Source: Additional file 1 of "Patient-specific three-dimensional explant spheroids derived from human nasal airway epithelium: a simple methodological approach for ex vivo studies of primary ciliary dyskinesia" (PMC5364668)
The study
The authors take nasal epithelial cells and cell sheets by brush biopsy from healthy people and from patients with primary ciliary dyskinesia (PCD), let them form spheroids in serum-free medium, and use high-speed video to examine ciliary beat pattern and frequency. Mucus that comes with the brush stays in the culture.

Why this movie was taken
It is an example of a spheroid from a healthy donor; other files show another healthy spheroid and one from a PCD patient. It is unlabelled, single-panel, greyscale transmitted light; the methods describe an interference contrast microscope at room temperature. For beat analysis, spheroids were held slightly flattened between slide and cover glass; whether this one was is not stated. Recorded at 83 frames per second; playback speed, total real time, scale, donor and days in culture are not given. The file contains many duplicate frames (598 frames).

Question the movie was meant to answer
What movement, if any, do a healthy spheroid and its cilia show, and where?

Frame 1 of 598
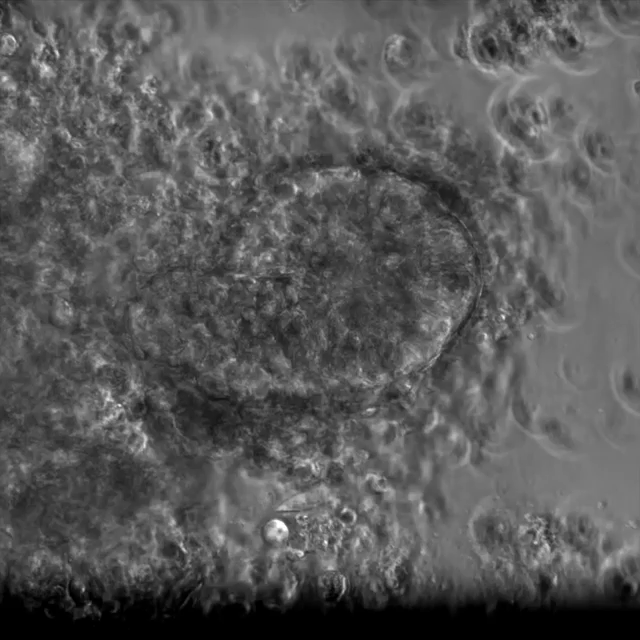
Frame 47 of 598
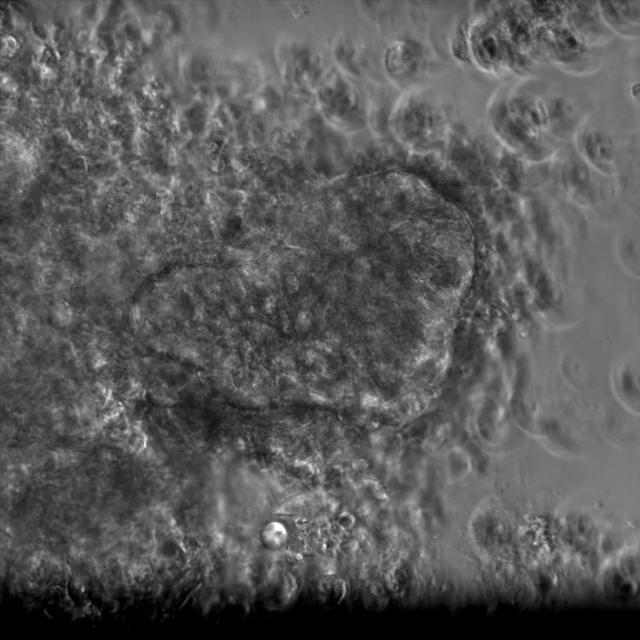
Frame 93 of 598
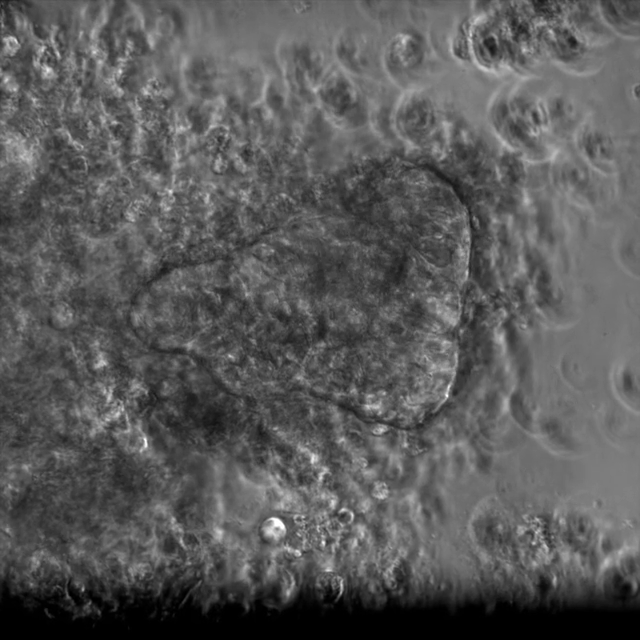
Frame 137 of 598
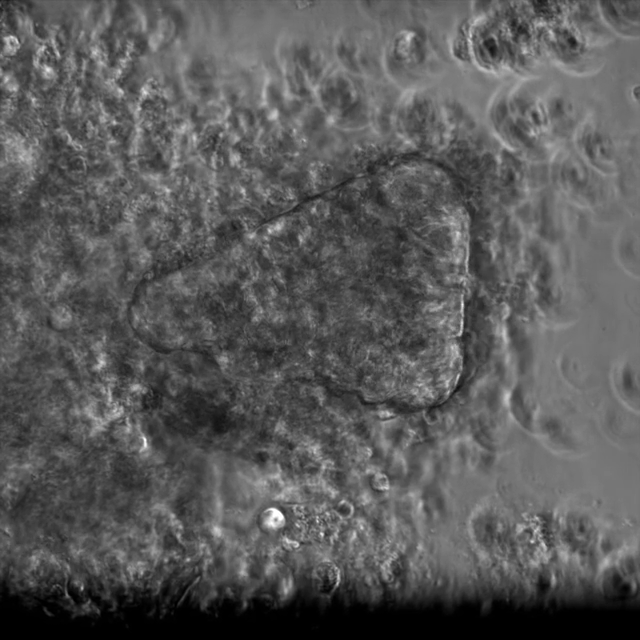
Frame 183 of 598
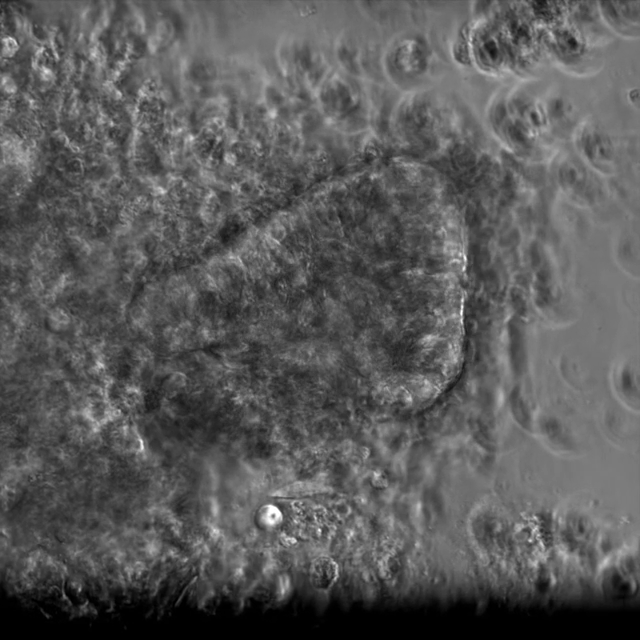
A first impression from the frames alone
The section returns as its own mirror image about 300 frames later, so the clip probably holds almost exactly one full roll. Seen: several outlines recur flipped across the long axis at a nearly constant lag. In frame 1 the broad lobe curls into a lip with an inward line on the upper side; in 305-311 the lip and cleft lie on the underside. The upper notch of 35-52 matches the underside notch of 349-392. The straight, streaked upper flank of 171-273 matches the straight, streaked underside of about 494-579. The upper flank sinks near 305 and the underside turns wavy at 597, when the outline again resembles frame 1. Known geometry: a rigid body rolling about an in-plane axis near focus shows a mirrored section after half a turn and the original after a full turn. Inference: half a turn takes about 305 frames and a full turn about 600, at a fairly steady pace. The notes reported one-way rolling but no period. If all frames are separate exposures at 83 per second, one turn takes about 7 s; if only 299 are distinct, about 3.6 s. The clip is about one period long, so repetition over several turns is not shown.

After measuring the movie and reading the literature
A ciliated nose-cell ball rolls one way
In one movie, a ball of healthy human nose cells rolls in one direction about its long axis so that its outline later returns as its own mirror image, and the clip probably stops a little short of one full roll, although a full turn at uneven speed cannot be ruled out.

The period cannot be settled from this clip: that needs a longer recording, and none exists in the paper. What follows comes from one spheroid in one movie.

The movie shows a lobed ball of nasal epithelium in mucus and debris whose outline changes continually. The first reader proposed a rigid roll, with the section returning mirrored after about 305 frames and unmirrored after about 600.

The mirrored return is real. Flipping sections across an axis tilted -10 degrees, along the body's long dimension, produces matches at near-constant delays. Among all orientations this axis stands out (0.378; maximum elsewhere 0.243), and reversing time in the flipped series removes the ridge (0.193 to 0.008). Pairs such as 185/545 and 205/565 show the straight, streaked flank changing sides. The roll is one-way: texture drifts upward in 20 of 20 kymograph windows.

The timing is less certain and probably differs from the claim. Upper-edge patterns reach the lower edge after about 370 frames, lower-edge patterns the upper edge after about 320. For a steadily rolling body cut slightly off axis these delays add up to one turn, about 690 frames; a synthetic body with that period reproduced both, while period 600 did not. In 18 of 22 start times the sum exceeds the clip, and the last frames do not resemble the first (r=0.07). At steady speed the clip holds about 0.86 turn (0.82-0.92).

Several results count against a firm period. Four of 22 start times, all in the first 35 frames, give sums of 530-590. When speed may vary, 0.74-0.98 turns fit about equally well and exactly one turn nearly as well (0.464 against 0.512). The drift rate implies a focal offset larger than the delays do. I therefore put about 70% on the clip being shorter than one turn. The reader's looser statement, about one turn, survives; "almost exactly one" does not.

Seconds are insecure. The decoded file has no exact duplicates, giving about 8.3 s at 83 frames per second, but a beating-like patch outside the spheroid runs at 14-15 Hz on that scale, above the paper's 7.0-11.5 Hz.

The healthy non-rotating and PCD movies show no body motion. The paper, now read in full with both figures, says this spheroid spins about its own axis through its cilia, without period or axis. I did not test the cause. Rotation of ciliated airway aggregates has been quantified elsewhere, and one apparently close paper could not be opened. This is a modest measurement of a reported behaviour.

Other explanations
1. One full roll in the clip (first reader, ~600). For: 4 of 22 early start times sum to 530-590; a variable-rate fit at 1.00 turn scores 0.464 against a best of 0.512. Against: steady-rate fit 0.315 against 0.498; last block does not resemble first, r=0.07. About 20-25%; needs uneven speed and some wobble or shape change to hide the return.
2. Rocking. For: none found. Against: best unflipped anti-diagonal -0.12; upward drift in 20 of 20 windows. <2%.
3. A roughly mirror-symmetric body giving chance flipped matches. For: flipped anti-diagonal 0.107. Against: diagonal ridge 0.193, and real drift. May contribute; <5% as sole cause.
4. Shape change or focus drift. For: large outline change. Against: would not pair flipped edges on one axis; surroundings have median drift near 0. <3% as sole cause.
5. Splicing or looping. For: glitch frames. Against: content is continuous across those checked; nothing repeats. <1%.

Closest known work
Nearest opened: PMC5364668 (the source): same spheroid, rotation about its own axis stated and attributed to cilia. Left as new: only an approximate axis and period.
PMC12467051, AggreBots (opened by passages): measures rotational velocity of ciliated human-airway aggregates from change of major-axis orientation; differs as in-plane turning of free bodies, not a roll seen in sections.
PMC10811512, Anthrobots (opened by passages): trajectory-based circling and angular speed of cilia-driven human airway spheroids.
PMC9356180, Wijesekara 2022, "Engineering rotating apical-out airway organoid for assessing respiratory cilia motility" (could not be opened; title known from reference lists): possibly closer still; content unread.
PMC8187229 (abstract only): simulated spinning velocity of multiciliated spheres.
PMC8647008, PMC10762242 (opened by passages): airway/nasal organoids; no roll period in passages returned.

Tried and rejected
- Whole-section flip search: best lag 360 with an anti-diagonal branch; separating upper and lower edges gave two lags.
- Gradient-energy texture feature: only 0.068 at lag 300, near the first reader's 305 but too weak to decide; it counts slightly against my lags.
- Weighted resampling gave a sum of 690-700; I no longer use it as an error bar because it ignores speed variation and axis choice, which a check shows dominate.
- Rocking: rejected.
- 299-distinct-frames claim: not supported as decoded.
- Time calibration: a lower-left patch outside the spheroid oscillates at 14.3-14.9 Hz on the 83 fps scale (4 of 4 windows), above the paper's 7.0-11.5 Hz. Its identity as cilia is unproven. Real seconds stay uncertain; with 299 distinct frames it would be about 29 Hz, implausible.
- The spheroid's own rim gave no clear beat peak in a region-averaged spectrum, so cilia driving the roll were not measured.

